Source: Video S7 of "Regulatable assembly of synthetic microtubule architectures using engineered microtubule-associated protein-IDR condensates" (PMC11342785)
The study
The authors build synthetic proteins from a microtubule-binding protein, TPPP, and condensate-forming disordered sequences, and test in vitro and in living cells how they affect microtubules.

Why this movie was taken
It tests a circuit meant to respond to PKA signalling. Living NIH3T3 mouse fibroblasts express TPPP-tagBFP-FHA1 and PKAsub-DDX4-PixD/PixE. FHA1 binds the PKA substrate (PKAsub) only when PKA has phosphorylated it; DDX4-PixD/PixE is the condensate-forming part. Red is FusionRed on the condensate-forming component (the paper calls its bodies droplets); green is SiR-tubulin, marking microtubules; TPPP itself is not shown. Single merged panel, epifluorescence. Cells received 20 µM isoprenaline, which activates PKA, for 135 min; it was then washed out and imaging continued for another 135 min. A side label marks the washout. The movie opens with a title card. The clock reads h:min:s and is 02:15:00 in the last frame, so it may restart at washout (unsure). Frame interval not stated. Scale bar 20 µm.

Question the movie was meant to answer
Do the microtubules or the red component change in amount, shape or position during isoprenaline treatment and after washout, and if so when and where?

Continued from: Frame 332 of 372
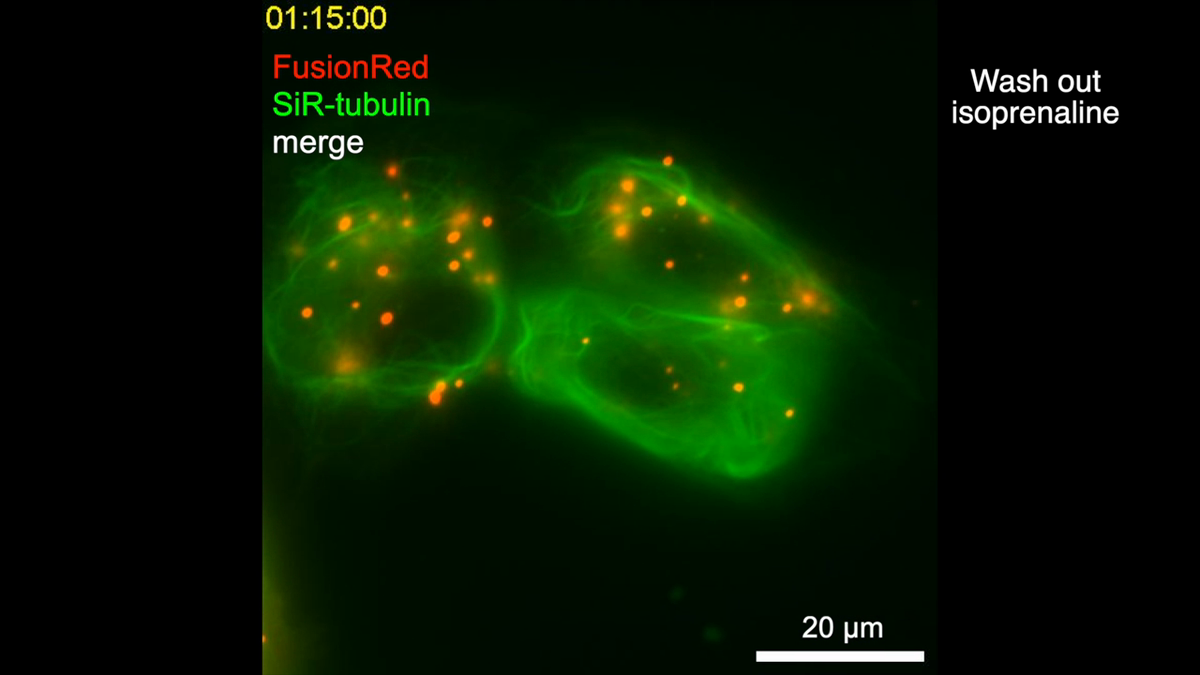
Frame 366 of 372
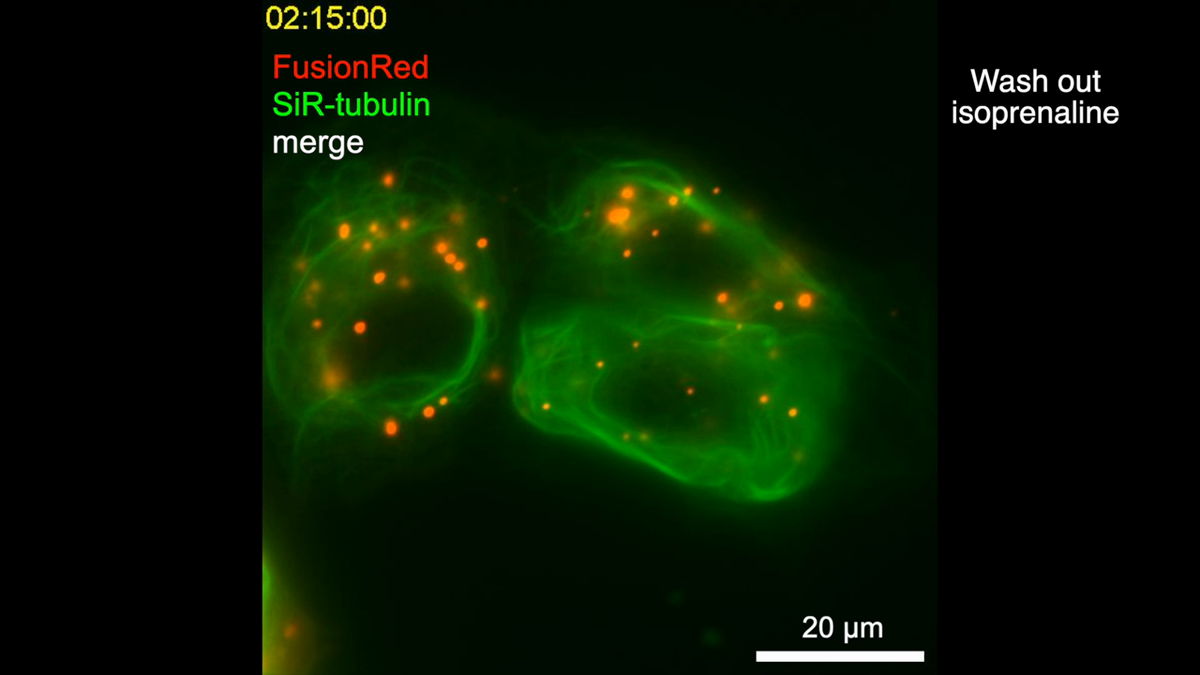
Through the last hour of washout, the lower cell's microtubule array keeps opening while bundles elsewhere persist, so recovery is partial and uneven. The lower cell's outer edge advances by about another 2 µm beyond drift, and its SiR-tubulin haze dims into separate curved strands as it probably flattens. It nevertheless regains only a small part of its lost length, ending about as compact as when isoprenaline was removed. Lost crosslinks could contribute to the opening, but so could respreading; overall dimming is shared with debris outside the cells. The left cell's bundle sharpens on the side of its nucleus facing its neighbours, where one also ran at the first isoprenaline image, so this looks like a network returning to focus and shape rather than new bundling. The upper cell's bundle persists but remains broader, about 4 µm, and fainter against its surroundings than at washout, so some loosening there has lasted.

The condensates do not dissolve. In the upper cell, two FusionRed droplets join into a lobed body by 105 min that then compacts, so they still fuse slowly without agonist. Droplets touching at the left cell's edge separate along its bundle, so contact need not mean fusion. This fits condensation independent of PKA; reversible PKAsub–FHA1 crosslinking remains possible but unproven without a TPPP signal, PKA readout or untreated control.

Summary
The circuit is designed so that isoprenaline activates PKA, PKA phosphorylates the PKAsub on the condensate component, and FHA1 on TPPP docks onto it, crosslinking microtubules. In these fibroblasts, FusionRed was already in round droplets and some microtubules were already bundled at the first isoprenaline image. Little changed by 15 min. By 60 min the upper and left cells had lost about four in ten of their droplets, while the remaining ones were larger. The lower cell's microtubule array drew in steadily from the first half hour, faster towards the end; its area had fallen by about a third at 135 min, leaving it compact and buckled.

After washout that collapse continued, reaching its minimum at about 30 min, then partly reversed. Between 15 and 45 min the left cell widened, the lower cell's hidden filaments reappeared and the upper cell's bundle broadened. By 135 min the lower cell's edge had advanced about 4 µm, but it was still far shorter than at the start. Bundles persisted in the upper cell, looser than before, and sharpened in the left, where one had run at the start. Droplets persisted throughout and kept fusing slowly. Network shape therefore followed cell contraction and respreading at least as closely as the drug.

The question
Partly answered. The microtubules changed in shape and position: they compacted gradually during isoprenaline, most strongly in the lower cell (frames 156–226), compacted further after washout (297), then opened partly (332–366). The upper bundle stayed about 3 µm wide during the drug and broadened to about 4 µm after washout. FusionRed coarsened in the upper and left cells while they were still in focus, but neither coated filaments continuously nor dissolved; later changes in droplet number are confounded by focus and rounding. SiR-tubulin dimming after washout is shared with debris, so it does not show microtubule loss.

The timing is compatible with slow, partly reversible PKA-driven crosslinking but does not establish it. Shrinkage, rounding, focus and SiR-tubulin stabilisation remain alternatives, with no TPPP signal, PKA readout or untreated control in this movie. The paper's TPPP control without FHA1 is a still figure that I have not seen.

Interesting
First, the lower cell contracted throughout isoprenaline, kept contracting for up to 30 min after washout, then respread. PKA might loosen adhesion, or light and medium exchange might stress the cell. In mouse embryonic fibroblasts PKA-substrate phosphorylation rises and then declines within an hour of continuous isoproterenol (PMC3855414), so the strongest signal may have passed before the sharpest collapse. I am confident of the shape change, not its cause. Image vehicle-treated cells and a non-phosphorylatable PKAsub, with membrane and PKA reporters.

Second, droplets line bundles yet stay round. In the paper's movie of TPPP recruited directly to DDX4-PixD/PixE hubs (S4), FusionRed already spreads along filaments at 15 min and replaces most droplets within about two hours. The PKA-gated link therefore looks much weaker, perhaps because few PKAsub sites are phosphorylated, or the droplets here are merely trapped. The contrast is clear; its cause is a guess. Image TPPP alongside, track droplets faster, and test an FHA1 mutant that cannot bind phosphopeptide.

Third, some droplets take 30–60 min to round up or stay lobed, while the cell with the densest microtubules keeps small ones. Small droplets over the upper nucleus also coarsen to one or two. Condensates may be viscous, and microtubules may cage them, although lower expression could also explain the small size. I am moderately sure of slow fusion, less so of caging. Use FRAP, rapid 3D imaging and expression-matched cells with and without microtubules.

